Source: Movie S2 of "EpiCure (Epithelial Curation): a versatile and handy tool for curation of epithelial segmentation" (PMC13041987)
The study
The authors present EpiCure, a napari plugin for checking and manually correcting cell segmentation and tracking in 2D time-lapse movies of epithelia. They try it on tissues from Drosophila, quail and zebrafish.

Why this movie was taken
It is the main example dataset, a live Drosophila pupal notum (a single-layer epithelium), stated to run from 20 to 32 h after pupal formation. No perturbation is mentioned. Left: E-Cad::GFP (grey), marking cell contours, probably shown as a local z-projection as in the related figure. Middle: automatic segmentation made with EpySeg, labelled "Uncorrected segmentation". Right: the same after manual curation, labelled "Corrected segmentation". In both maps one colour means one cell; colours are identity labels, not measurements. The printed clock runs from 0.00 to 10.64 h over 134 frames, about 4.8 min apart. Scale bar 30 µm.

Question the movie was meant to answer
How do the cells of this tissue look and change over time, and how do the segmentation maps before and after manual correction compare?

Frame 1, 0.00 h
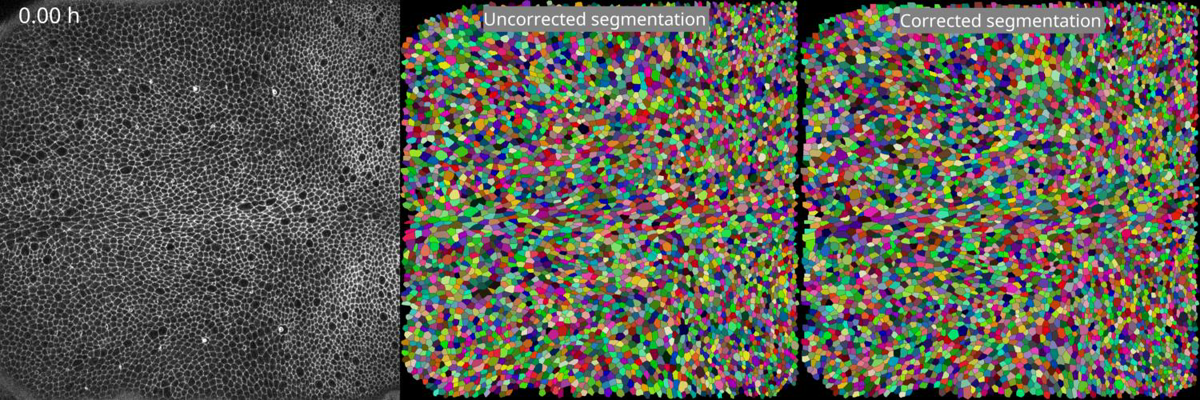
The notum is the back of the pupal thorax, here a single sheet of epithelial cells joined near their apices by adherens junctions. E-Cad::GFP marks these junctions: E-cadherin binds neighbours to each other and, through catenins, to contractile actomyosin, so each outline reflects a balance between adhesion and tension. Work on this tissue shows that it remodels by division, neighbour exchange, shape change and caspase-dependent extrusion, which is frequent near the midline, while sensory organ precursors divide to build bristles. No perturbation is mentioned, so the movie should follow normal development and test whether cell identities can be tracked through it.

At the start the sheet is continuous, with closed junctional outlines and no gaps. It is already regionalised: a band of cells along the probable midline is stretched parallel to it, whereas cells on either side are more compact polygons. Toward one end, probably posterior, cells have smaller apices and a denser, brighter junctional network, partly because more membrane is packed into each area. Scattered larger, rounder cells may be entering mitosis, and some could be sensory precursors; one frame cannot distinguish these. Both segmentation maps recover this same architecture, so any differences lie at individual junctions, hard to judge at this scale.

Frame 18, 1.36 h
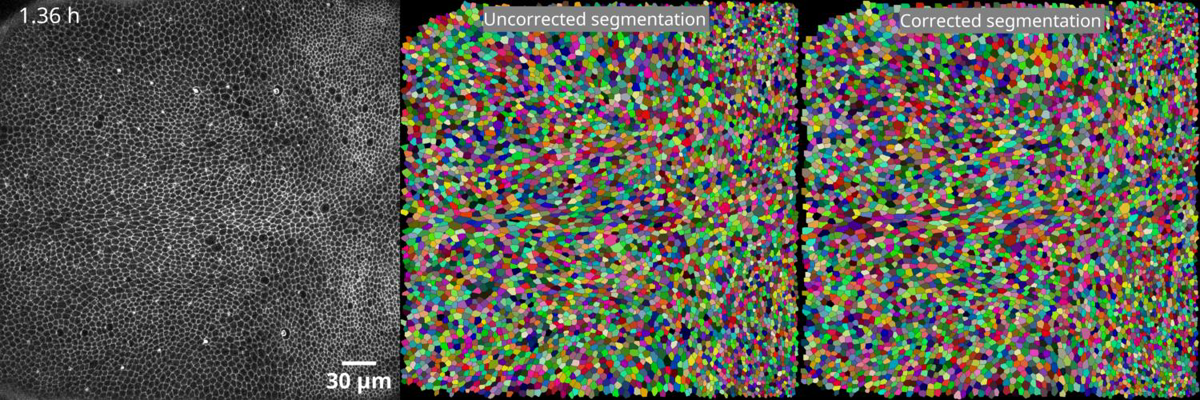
The notum epithelium is completing a round of divisions while it remodels without losing continuity. Large, round apices, scattered through the sheet at the start and conspicuous near the anterior midline, swell for about 15–20 minutes and then split into two smaller cells, which identifies them as mitotic. Anteriorly they fall from about 14 at a time to about 3 within an hour, leaving smaller, more uniform cells. Many large cells remain in the small-celled posterior region, so timing differs between regions. Midline cells are still stretched along the axis.

Two pairs of E-Cad-rich spots keep mirror-image positions on either side of the midline, which fits dorsocentral macrochaetes and supports the earlier midline assignment. The posterior pair now reads as small rings, probably bristle-organ cells rearranging their junctions. More small E-Cad-rich points stand out elsewhere, perhaps the small apices of developing microchaete cells, though some could be extruding cells.

Both maps still tile the sheet; their broad agreement cannot verify individual lineages.

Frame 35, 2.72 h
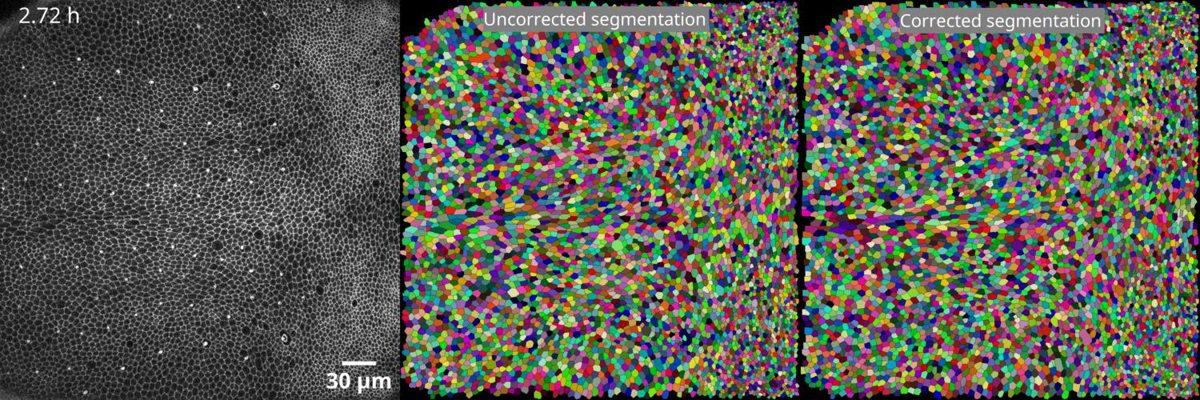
Sensory organ lineages are becoming more distinct within the notum while the background epithelium passes through a lull in division. Many more compact E-Cad-rich points now stand out, spaced in rough rows parallel to the midline on both sides, as expected of microchaetes. Most keep their positions instead of vanishing, unlike extruding cells. Probably, divisions within each lineage produce cells with small apices, and new or shrinking contacts concentrate E-cadherin; spacing by Notch–Delta lateral inhibition would have been set earlier. The putative macrochaetes persist, the posterior pair still ring-like.

Posteriorly, most large, rounded cells are gone within about half an hour, with only a few isolated ones afterwards, so a clustered round of divisions has just ended there. Extrusion is visible along the midline: an apex shrinks over roughly an hour to a bright point while its neighbours close into a rosette. In other nota the midline is compressed, which promotes this elimination (PMC12992536).

The posterior macrochaetes separate by about 8 µm and posterior midline cells begin to elongate across the axis, so widening is starting; anterior midline cells stay axially elongated. Both maps retain this pattern.

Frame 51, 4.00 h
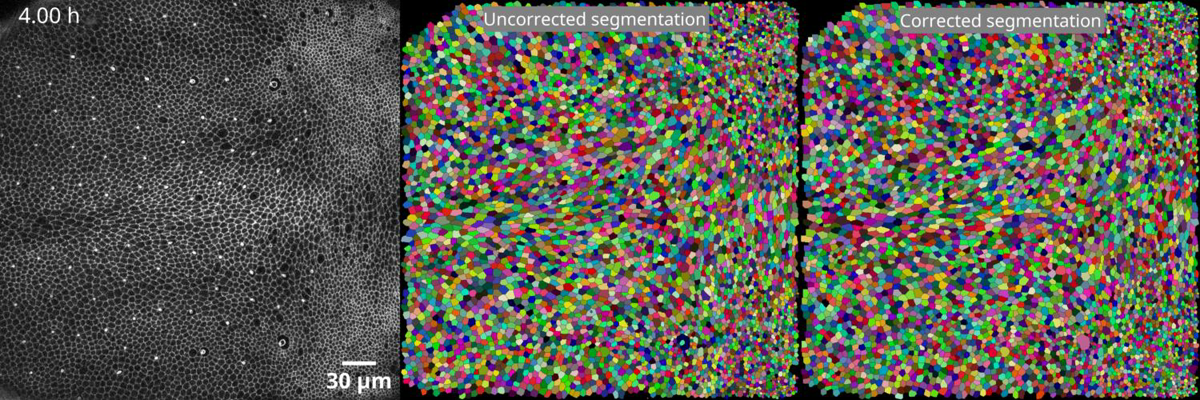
The posterior pair of putative macrochaetes is building its external organ. Each ring around a small E-Cad-rich centre is now wider and clearer, on both sides of the midline. In notum bristles the socket cell surrounds the emerging shaft (PMC7004564), so these are probably nested socket and shaft apices, with the outer cell expanding. The corrected map shows a single cell of about 100 µm² at each site, roughly three times an ordinary apex, so it may not keep the two apices separate.

The sheet is widening: the anterior macrochaetes move apart by about 15 µm and the posterior ones by about 7 µm, in opposite directions on the two sides, which sample drift cannot do.

Division resumes. Large, dark apices cluster just anterior to the small-celled region and then split. In other nota a second wave of oriented divisions peaks near 23 h APF (PMC4811803), about 3 h on this clock if the stated stage holds. Extrusions continue along the midline, while microchaete points hold their rows and persist.

Posterior cells at the midline stretch more clearly across it, nearly perpendicular to their anterior neighbours, suggesting a different local stress pattern or an emerging scutum–scutellum boundary. The sheet stays sealed.

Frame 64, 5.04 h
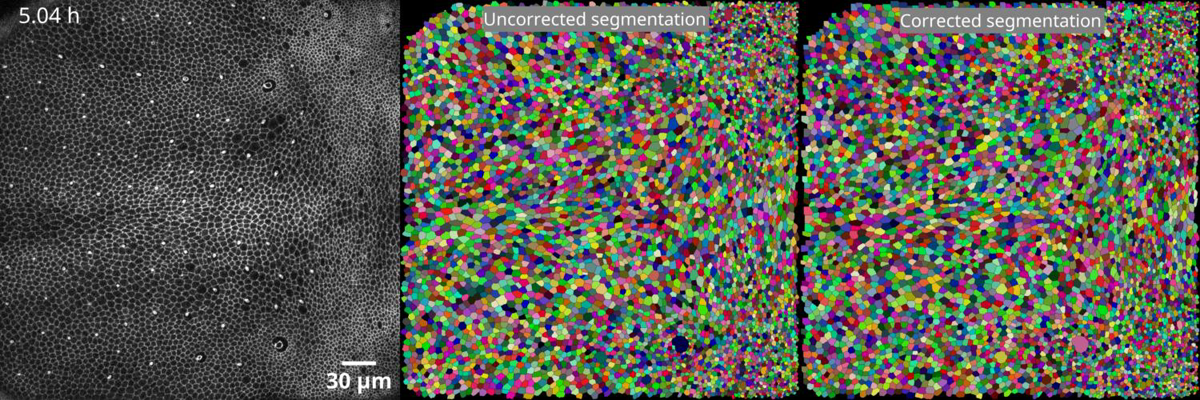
The bristle organs keep differentiating while a renewed bout of division runs through the posterior sheet around them. Socket and shaft apices of the posterior macrochaete pair, if that is what they are, persist as rings around an E-Cad-rich centre. The more anterior pair now also looks like small rings, suggesting the same nesting starts there later.

Microchaete points hold their spacing, but many lateral ones, and the macrochaetes, sit about 3–6 µm further anterior, whereas midline tissue level with the posterior macrochaetes has moved only about 0–2 µm. The sides therefore flow past this part of the midline; drift could add a shared component but not the difference. The anterior macrochaetes also separate by another 7 µm or so.

Dark, enlarged apices keep appearing posteriorly and just in front of the small-celled region and then split in two, so these are mitoses and not merely stragglers. Extrusions continue, while midline cells keep their two contrasting orientations.

The uncorrected map first kept a separate centre in one posterior ring, but now fills it as one large cell, as the corrected map already did. Since E-Cad still shows the inner contour, this reflects segmentation, not cell fusion or loss of the shaft cell.

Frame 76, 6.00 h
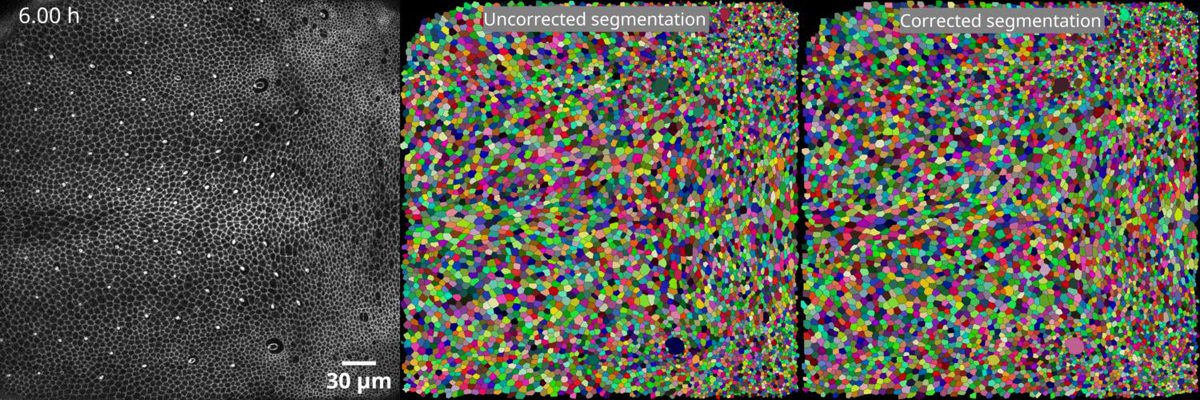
The notum keeps remodelling gradually, with lateral tissue and its bristle organs still moving anteriorly. Both macrochaete pairs move about 5–7 µm together on the two sides. Anterior midline cells move about as far, roughly 5–6 µm, but midline tissue level with the posterior macrochaetes moves only about 2 µm. Unequal movement argues for some real tissue flow rather than sample drift alone; contractile stress or pulling by neighbouring tissue could drive it, but neither is measured here. Widening has slowed, with the posterior pair separating by only about 1 µm.

The posterior macrochaetes persist as large socket-like apices of about 150 µm², each around a closed inner contour that is brightest on its anterior side. The shaft–socket junction is probably being reshaped as the organ matures, though a height change could alter its projection.

The cluster of dark, enlarged apices between the midline and one posterior macrochaete has largely dispersed as its cells divide, while others still round up posteriorly. In the anterior midline region, many cells keep their identity labels and neighbours while moving, so local rearrangement is modest and cell-level tracking is plausible there.

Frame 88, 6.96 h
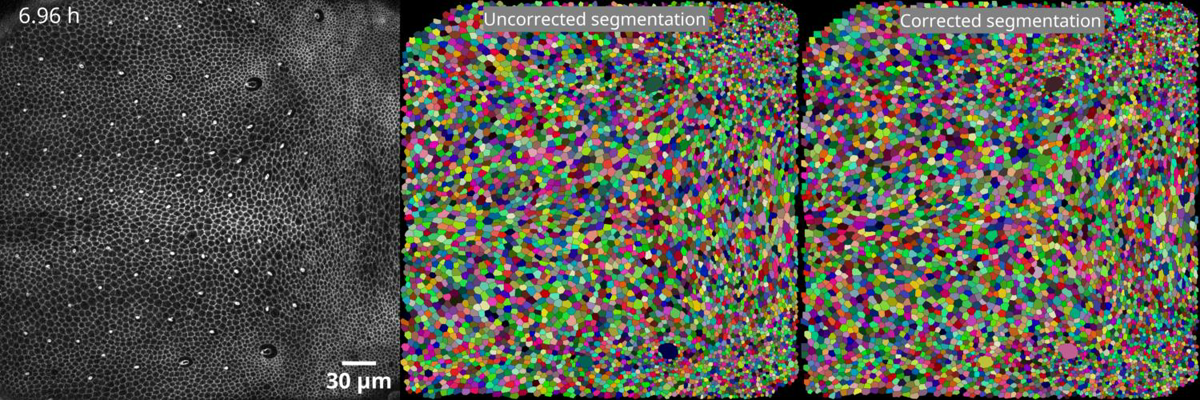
The anterior macrochaete pair is now following the posterior pair's path. On each side the probable socket cell is widening around a distinct small E-Cad ring, from about 60 to about 90 µm² in an hour in the corrected map. Another ring-like organ is clear in the posterior-lateral tissue, probably a further macrochaete. In the posterior pair the inner ring persists inside an outer apex that has grown to about 170 µm², mostly on its posterior side, so the probable shaft contour now sits toward the front of the socket. In another macrochaete, shaft and socket cells endoreplicate strongly up to 29 h APF (PMC3368872), which could support such growth.

The lateral sheet and its organs advance another 5–8 µm anteriorly. Anterior midline cells keep up, at about 7–9 µm, and hold their labels; midline tissue level with the posterior macrochaetes lags at about 4 µm. The posterior pair also separates by about 6 µm, so widening has resumed there.

Posteriorly, large cells elongated across the midline become more prominent, and junctions there begin to look weaker. Some cells have probably flowed into view, so this need not mean local stretching. Dark, enlarged apices there are now sparser, suggesting the late mitoses are tapering off, while extrusions continue.

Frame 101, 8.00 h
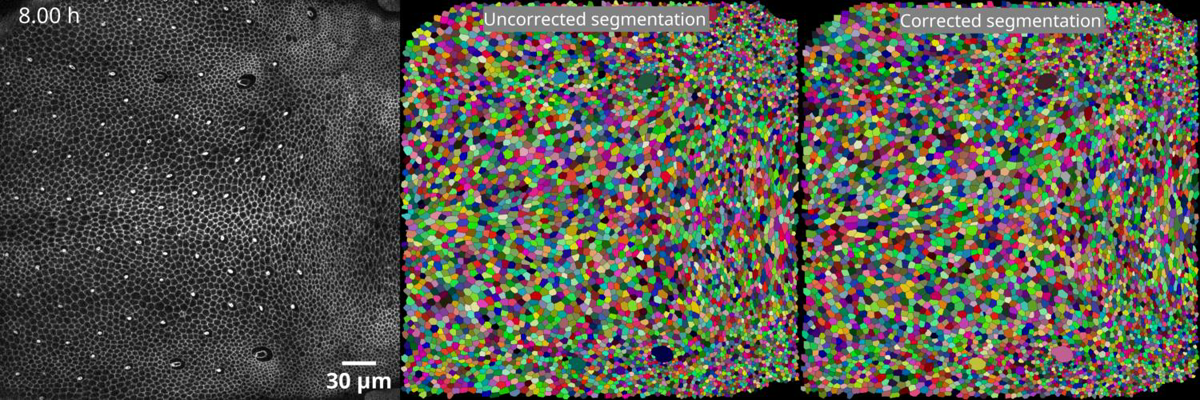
The notum now flows anteriorly almost everywhere, but one stretch of the midline lags. The macrochaete pairs move about 5–8 µm in the hour, bilaterally. Axially stretched anterior midline cells move as far, about 7–9 µm, mostly keeping their labels and neighbours. Midline tissue level with the posterior macrochaetes moves only about 2 µm, while cells at the posterior midline advance 5–9 µm toward it. The midline is therefore lengthening in front of this slow zone and shortening behind it. Extrusion is frequent in the shortening part, where apices shrink and neighbours close over them; neighbour exchange may also contribute, but I have not separated the two. Tissue entering posteriorly and leaving anteriorly also changes the population in view.

The posterior macrochaetes still show a closed E-Cad contour within a large dark apex approaching 200 µm². The anterior pair remains smaller, though its ring-like organs are distinct. Both maps show each organ as one large cell, although E-Cad shows two nested contours.

At the posterior midline, E-Cad signal has fallen to about two-thirds of that just anterior to it, perhaps because the surface is starting to bend. Microchaete rows persist, and rounded cells are now rare, so division is fading.

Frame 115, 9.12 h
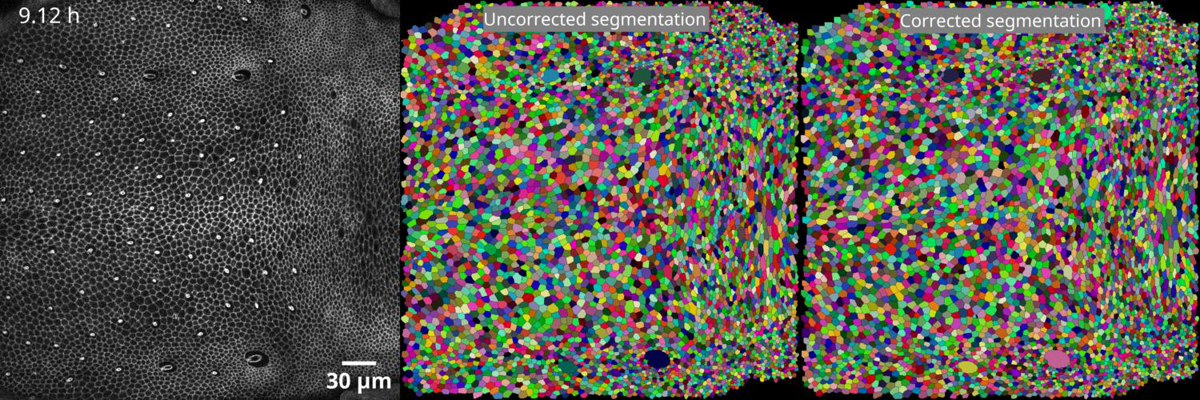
The notum widens faster across its midline at the back while it flows anteriorly. The posterior macrochaetes move about 5–6 µm anteriorly while separating by roughly 7–8 µm, and the anterior pair advances farther, about 8 µm, with only about 4 µm of separation. Opposite lateral motion on the two sides cannot be simple sample drift, although a change in tissue curvature could contribute through the projection. Lateral pulling or neighbour exchange could do this; neither is measured.

Anterior midline cells move forward 6–9 µm with their labels and neighbours, and their apices are slightly less elongated along the axis. Midline tissue level with the posterior macrochaetes again moves least, about 2–4 µm, so the midline keeps stretching in front of it. Cells therefore become rounder while the tissue lengthens, which shape change alone cannot explain; neighbour exchange or oriented division probably contributes. Behind, posterior midline cells still advance toward the slow zone and stay elongated across the axis, with extrusions continuing there.

Junctions at the posterior midline edge darken further, perhaps because the surface there is bending out of the projected layer.

Macrochaete rings and microchaete points persist, so the bristle organs ride with the sheet. Both maps remain continuous and follow this deformation.

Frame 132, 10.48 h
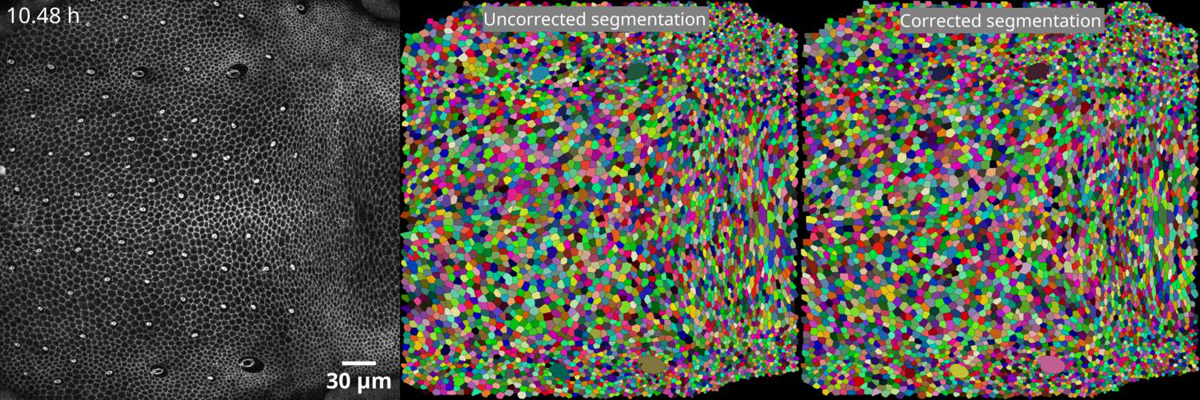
The notum keeps spreading across its midline while it flows anteriorly. The posterior macrochaetes move about 4–6 µm anteriorly and separate by roughly another 7–10 µm; the anterior pair advances 8–9 µm and also separates, by about 5 µm. Anterior midline cells advance about 10 µm with their labels and lose part of their axial stretch, while midline tissue level with the posterior macrochaetes moves only about 4 µm, so the midline between them continues to lengthen.

At the posterior midline, a broad transverse band of weak E-Cad has replaced the earlier patches, with signal about 60% of that just in front of it and no similar loss laterally. Cells in and beside it remain slender and elongated across the midline, as expected if the sheet is compressed along the axis or stretched laterally. The band probably marks a furrow forming at the scutum–scutellum boundary, with junctions dropping out of the projected layer; E-cadherin loss is less likely because cell outlines remain traceable.

One posterior macrochaete gets a new identity in the uncorrected map at about 9.4 h but keeps it in the corrected one. Its E-Cad ring persists, so this is a broken track, not cell replacement.

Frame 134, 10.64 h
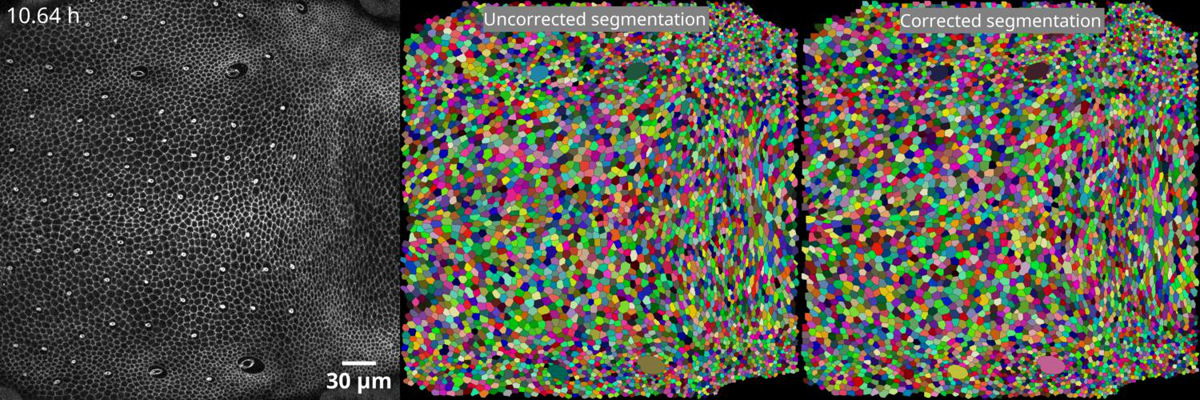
The notum barely changes in these ten minutes, as its slow flow predicts. The anterior macrochaetes and anterior midline cells creep about 1 µm further anteriorly, which matches their pace over the previous hour but is close to what I can measure. The posterior pair moves even less, and any further separation is too small to be sure of. The socket-like apices keep their E-Cad contours, the microchaete rows hold, and I see no new cluster of rounded cells, so nothing suggests renewed mitosis or organ loss.

The transverse band of weak E-Cad at the posterior midline persists with its elongated cells, so it is not a momentary loss of signal, and a forming scutum–scutellum furrow remains the likeliest reading. In the uncorrected map about one cell in twenty there loses its label across these frames, whereas the corrected map keeps essentially all of them; anterior midline cells and all four macrochaetes keep theirs in both. Since the outlines persist, faint, crowded junctions in a bending surface probably break the automatic tracks, and these changes are not evidence for neighbour exchange or cell turnover.

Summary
The notum is a single-layer epithelium whose E-cadherin junctions hold it sealed while cells divide, extrude, build bristle organs and flow. Rounded apices visibly split in two. A first bout of division ends by about 1 h anteriorly and 2 h posteriorly; a second, mainly posterior bout runs from about 3 to 7 h. Cells extrude throughout, shrinking to a point as neighbours close over them, most densely along the midline and later posteriorly. Microchaete rows stand out by 2.7 h and persist. Probable macrochaetes form socket-like rings, the posterior pair clearly by 4 h and the anterior pair at 5–7 h, and keep enlarging. From about 3 h the sheet flows anteriorly, carrying macrochaetes roughly 30–48 µm between 4 and 10.6 h. The anterior midline moves with it; only midline tissue near the posterior macrochaetes lags. The posterior pair separates by about 20 µm by 4 h, pauses, and reaches about 50 µm by the end. A transverse band of weak E-Cad, probably a scutum–scutellum furrow, develops posteriorly from about 6–7 h and is broad by 10.5 h.

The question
The movie answers largely. 0.00 h versus 4.00 h shows divisions, widening and emerging organs; 6.00 h versus 10.64 h shows flow, widening and furrowing. Both maps capture the same architecture, so automatic outlines are already largely faithful. Curation mainly repairs identity through time: from 4 h, anterior cells lose their label about ten times less often per frame in the corrected map. One posterior macrochaete changes identity in the uncorrected map at about 9.4 h but not in the corrected one, while its E-Cad ring persists. In the companion event movie of the same recording, uncorrected tracks mark about 48% of the area as cells that will divide at 0 h, against about 30% after correction, so broken or misplaced tracks probably create false divisions. Curation does not separate socket from shaft: at 4.00 h the corrected map fills one posterior organ where the uncorrected map keeps a centre. True error rates need an independent reference.

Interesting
1. Bristle organs mature in sequence: posterior macrochaetes, then anterior ones, while some microchaete points open into small ovals near the end. Posterior macrochaete apices grow from about 100 to 250 µm² between 4 and 10.5 h. This could reflect staggered precursor divisions or endoreplication. The order is fairly certain, cell identities less so. Test: label socket and shaft cells with Su(H) and Pax2 reporters and time their divisions and DNA content.

2. The midline lengthens in front of the posterior macrochaetes, by about 30% in its middle stretch, yet cells there lose most of their axial elongation; behind, it shortens by about a third where extrusions are dense. Neighbour exchange or oriented division must therefore offset shape change in front, and extrusion may contribute behind. The flow pattern is fairly certain, the causes are not. Test: use corrected tracks to separate the contributions, and block extrusion with a caspase inhibitor such as p35.

3. Posterior midline cells elongate across the axis from about 2.7 h, before E-Cad fades there. Furrowing is likely, E-cadherin loss less so. Test: examine unprojected z-stacks with a membrane marker, and measure junction recoil after ablation along and across the band.

